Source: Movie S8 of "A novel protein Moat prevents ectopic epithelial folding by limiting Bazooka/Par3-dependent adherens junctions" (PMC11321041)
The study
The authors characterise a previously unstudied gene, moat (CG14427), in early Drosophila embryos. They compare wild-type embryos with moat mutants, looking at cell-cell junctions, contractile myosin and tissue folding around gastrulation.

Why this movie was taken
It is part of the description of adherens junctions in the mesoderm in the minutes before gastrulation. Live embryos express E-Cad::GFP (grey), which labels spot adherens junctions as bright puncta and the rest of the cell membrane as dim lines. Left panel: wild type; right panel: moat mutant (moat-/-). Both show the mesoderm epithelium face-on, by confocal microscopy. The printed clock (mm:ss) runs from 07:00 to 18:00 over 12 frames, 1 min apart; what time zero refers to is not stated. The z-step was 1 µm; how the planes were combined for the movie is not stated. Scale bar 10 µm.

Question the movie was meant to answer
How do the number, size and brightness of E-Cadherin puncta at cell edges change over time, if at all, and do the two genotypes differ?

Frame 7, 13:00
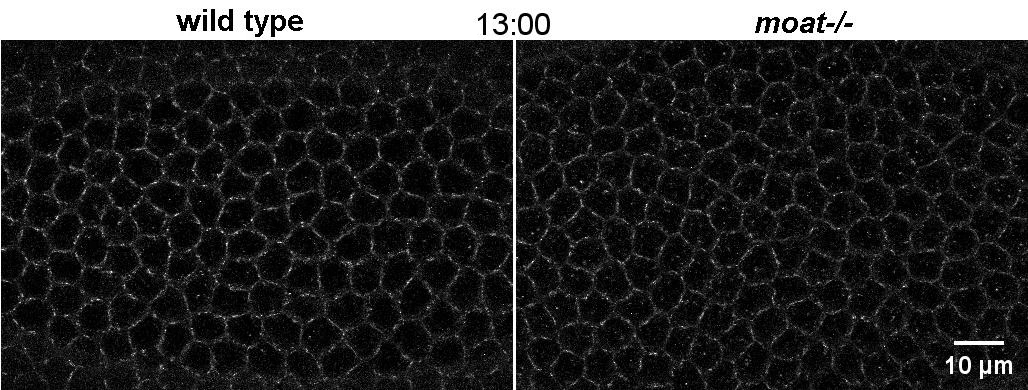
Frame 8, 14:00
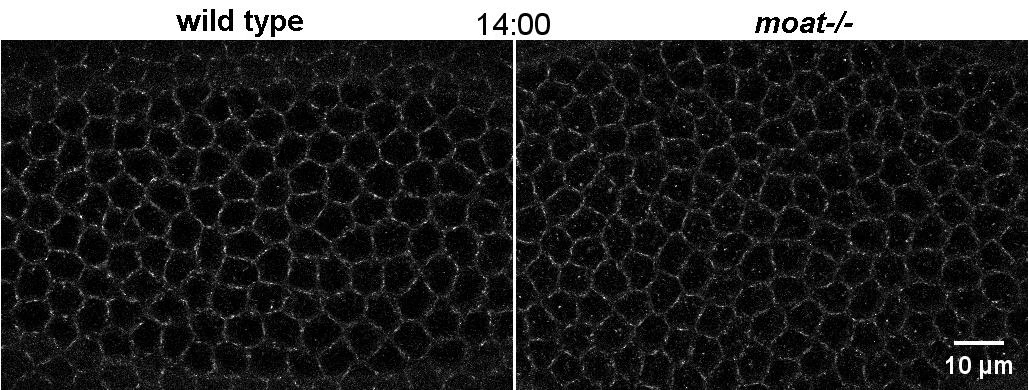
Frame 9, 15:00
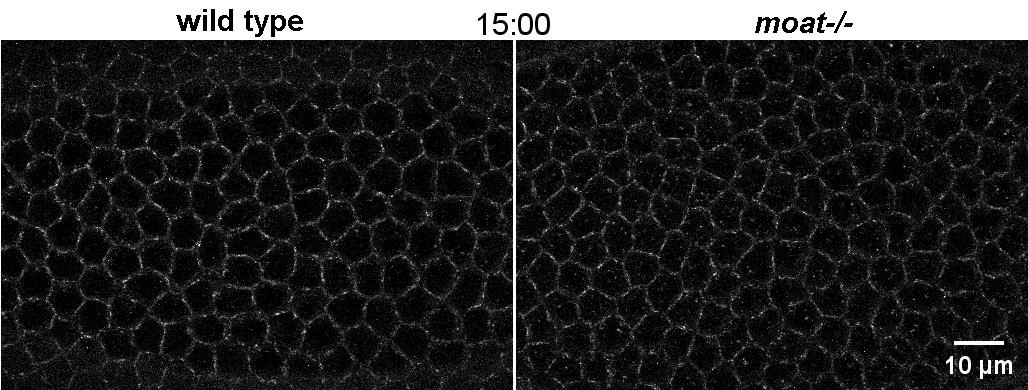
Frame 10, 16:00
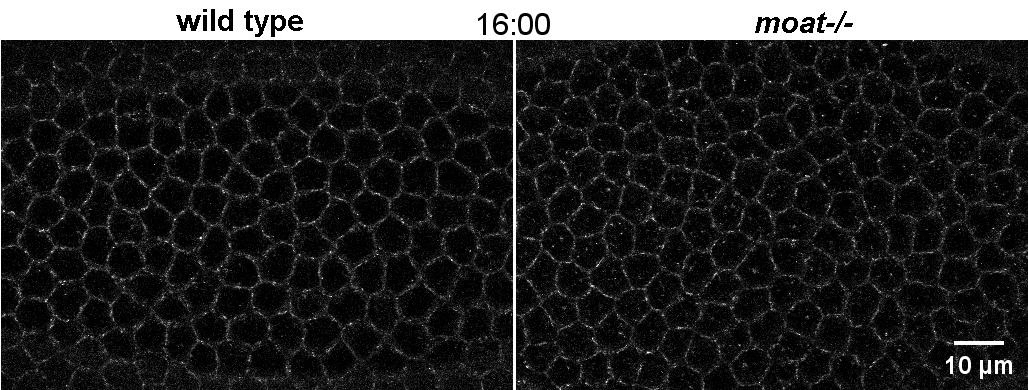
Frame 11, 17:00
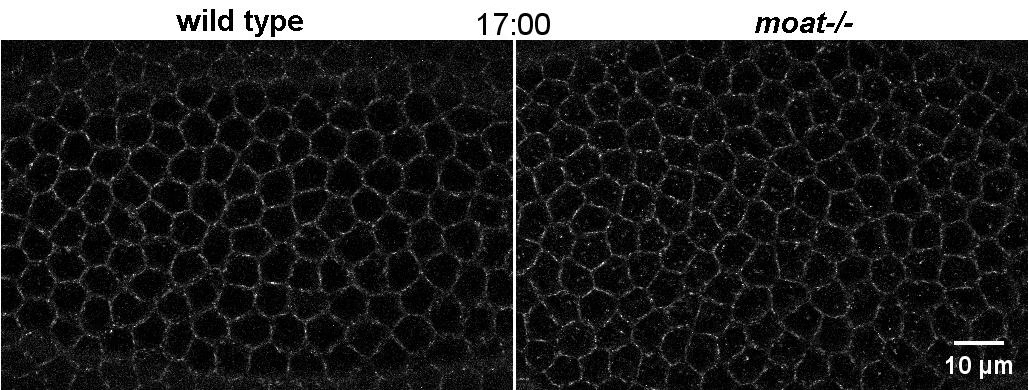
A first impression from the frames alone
E-Cadherin clusters thin in wild type but keep growing without Moat, so the genotype difference reverses. Frames: wild-type contacts start with many bright clusters and fade to fine dots. Mutant contacts start finely speckled and gain bright stretches, overtaking wild type by 17:00-18:00 (notes: about 0.5 against 0.3 strong clusters per 10 µm at 18:00). The notes favour late or slow assembly in the mutant. Established: Snail drives junction loss in the mesoderm before myosin stabilises junctions. Inference: the late phase could instead be a failure to downscale, with Moat needed to limit cluster growth or to permit Snail-dependent loss. That reading would fit the larger, brighter clusters in the companion movies, whose tissue is unconfirmed. A simple delay and a failed reduction predict opposite futures: a delayed mutant should later thin like wild type, while a mutant that cannot downscale should keep bright clusters into folding. The movie ends before they separate. One embryo per genotype and uncertain stage matching limit this.

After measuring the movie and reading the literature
Junction clusters fade normally, grow without Moat
In one normal and one moat-mutant fly embryo filmed just before folding, adhesion clusters between mesoderm cells shrink modestly in the normal embryo but grow in the mutant, which is the result the source paper itself reports and plots.

Before the fly mesoderm folds, its cells normally dismantle much of their early, Bazooka-dependent adhesion. The first reader saw E-Cadherin clusters fade in wild type and grow in the moat mutant until the ranking reversed, and suggested failed downscaling rather than slow assembly.

The decisive tests, furrow-aligned series of several embryos and snail moat double mutants, cannot be run from these files. What can be counted is one embryo per genotype. Between 07:00 and 18:00, wild-type clusters fall from 2.17 to 1.46 per 10 um of contact; mutant clusters rise from 0.65 to 1.63. Both halves of each field agree, and the curves cross between 16:00 and 17:00 at three of three thresholds.

Several measurements weaken this. Wild-type membrane brightness drops 16%, and dimming the first frame by that amount reproduces the last frame's cluster numbers. Normalised to net membrane signal, the wild-type fall is 21%; normalised to the membrane median it vanishes. The mutant rise survives both. An 18% gain on the mutant moves the crossing from 17:00 to 13:00. The mutant's growth is therefore solid here; the size of the wild-type fall, the minute of reversal and the low mutant start are not.

Companion movies help. Bazooka clusters in mesoderm (S7) fall in wild type, rise in the mutant, and are already larger in the mutant at the first frame. In ectoderm (S9) they grow in both genotypes. During folding (S11), mutant E-Cadherin clusters do not thin over the first 11 min, against a simple delay; but wild type rises too and starts close, so that test is weak. Mutant furrowing is 2.5 min slower, yet late stage 5 stained embryos already show excess junctions, and genomic rescue restores the normal Bazooka contrast. I put failed downscaling at about 87%, mostly on the paper's data. Whether Moat works within the Snail pathway or in parallel is untested: mutant Bazooka is raised in ectoderm too.

This is the source paper's own result. Its text cites this very movie for spot junctions following Bazooka's trend, Figure 5H plots the wild-type fall and mutant rise in three embryos, and Figure 9 draws the same model. Only the un-normalised crossover goes unstated in the passages I read; the Methods normalise curves to their starting mean. An early pro-assembly role for Moat could hide there, but gain sensitivity and the absence of an early Bazooka deficit in S7 and S9 make it unlikely, about 4%. The reader correctly rediscovered the paper's central finding; as a new lead it scores low.

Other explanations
1. Simple delay or stage mismatch: mutant clusters are earlier on the same curve and will thin later. For: the mutant starts lower (0.65 against 2.17 per 10 um) and its furrow takes 2.5 min longer to reach 5 um; S11 cannot exclude a brief thinning before its first frame. Against: no thinning in S11 over 0-11 min; excess junctions in late stage 5 fixed embryos; Baz clusters already larger at the first S7 frame (16.5 against 8.0 px). As sole cause about 8%.
2. Dimming, focus or display scaling makes both trends. For: a 16% dimming reproduces the raw wild-type drop; the median-normalised wild-type fall is absent; interior signal falls 11.3 to 6.2 in wild type against 11.3 to 9.5 in the mutant. Against: the mutant rises 61% or more after normalisation; the paper's N=3 z-stack curves agree. As sole cause about 3%; as a contributor to the size of the wild-type fall about 60%.
3. General rise in Baz/E-Cad clustering, independent of Snail. For: mutant Baz is raised in ectoderm too, and the authors say Moat may limit Baz puncta size and density. Compatible with the main reading and probably part of it; whether Moat acts within the Snail pathway or in parallel is untested.

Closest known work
PMC11321041 (opened; source paper): same movie, same opposite trends, same interpretation. Left as new: only the un-normalised crossover, which depends on relative brightness. Weng & Wieschaus 2016 and 2017, as cited there: Snail-dependent loss of Baz and junctions in wild-type mesoderm before apical constriction, with myosin-dependent recovery. Neither was opened: PMC4754717, a recalled id I took to be the 2016 paper, is outside the open collection, and searches returned neither. PMC2885938 (search hit, not opened) concerns aPKC control of Baz position, not Moat.

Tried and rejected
Fixed thresholds 50-100; thresholds relative to membrane median and to net membrane signal; halves and thirds of the field; simulated dimming of wild type and gain of the mutant. The crossover minute was rejected as a biological time because it shifts with gain. S7's noise-scaled (7 SD) counts were set aside because wild-type background rises late. S10 was not used: drawn outlines cover the junctions. S11 was first read by eye, then measured; the wild-type rise there led me to downgrade it as a test of delay.

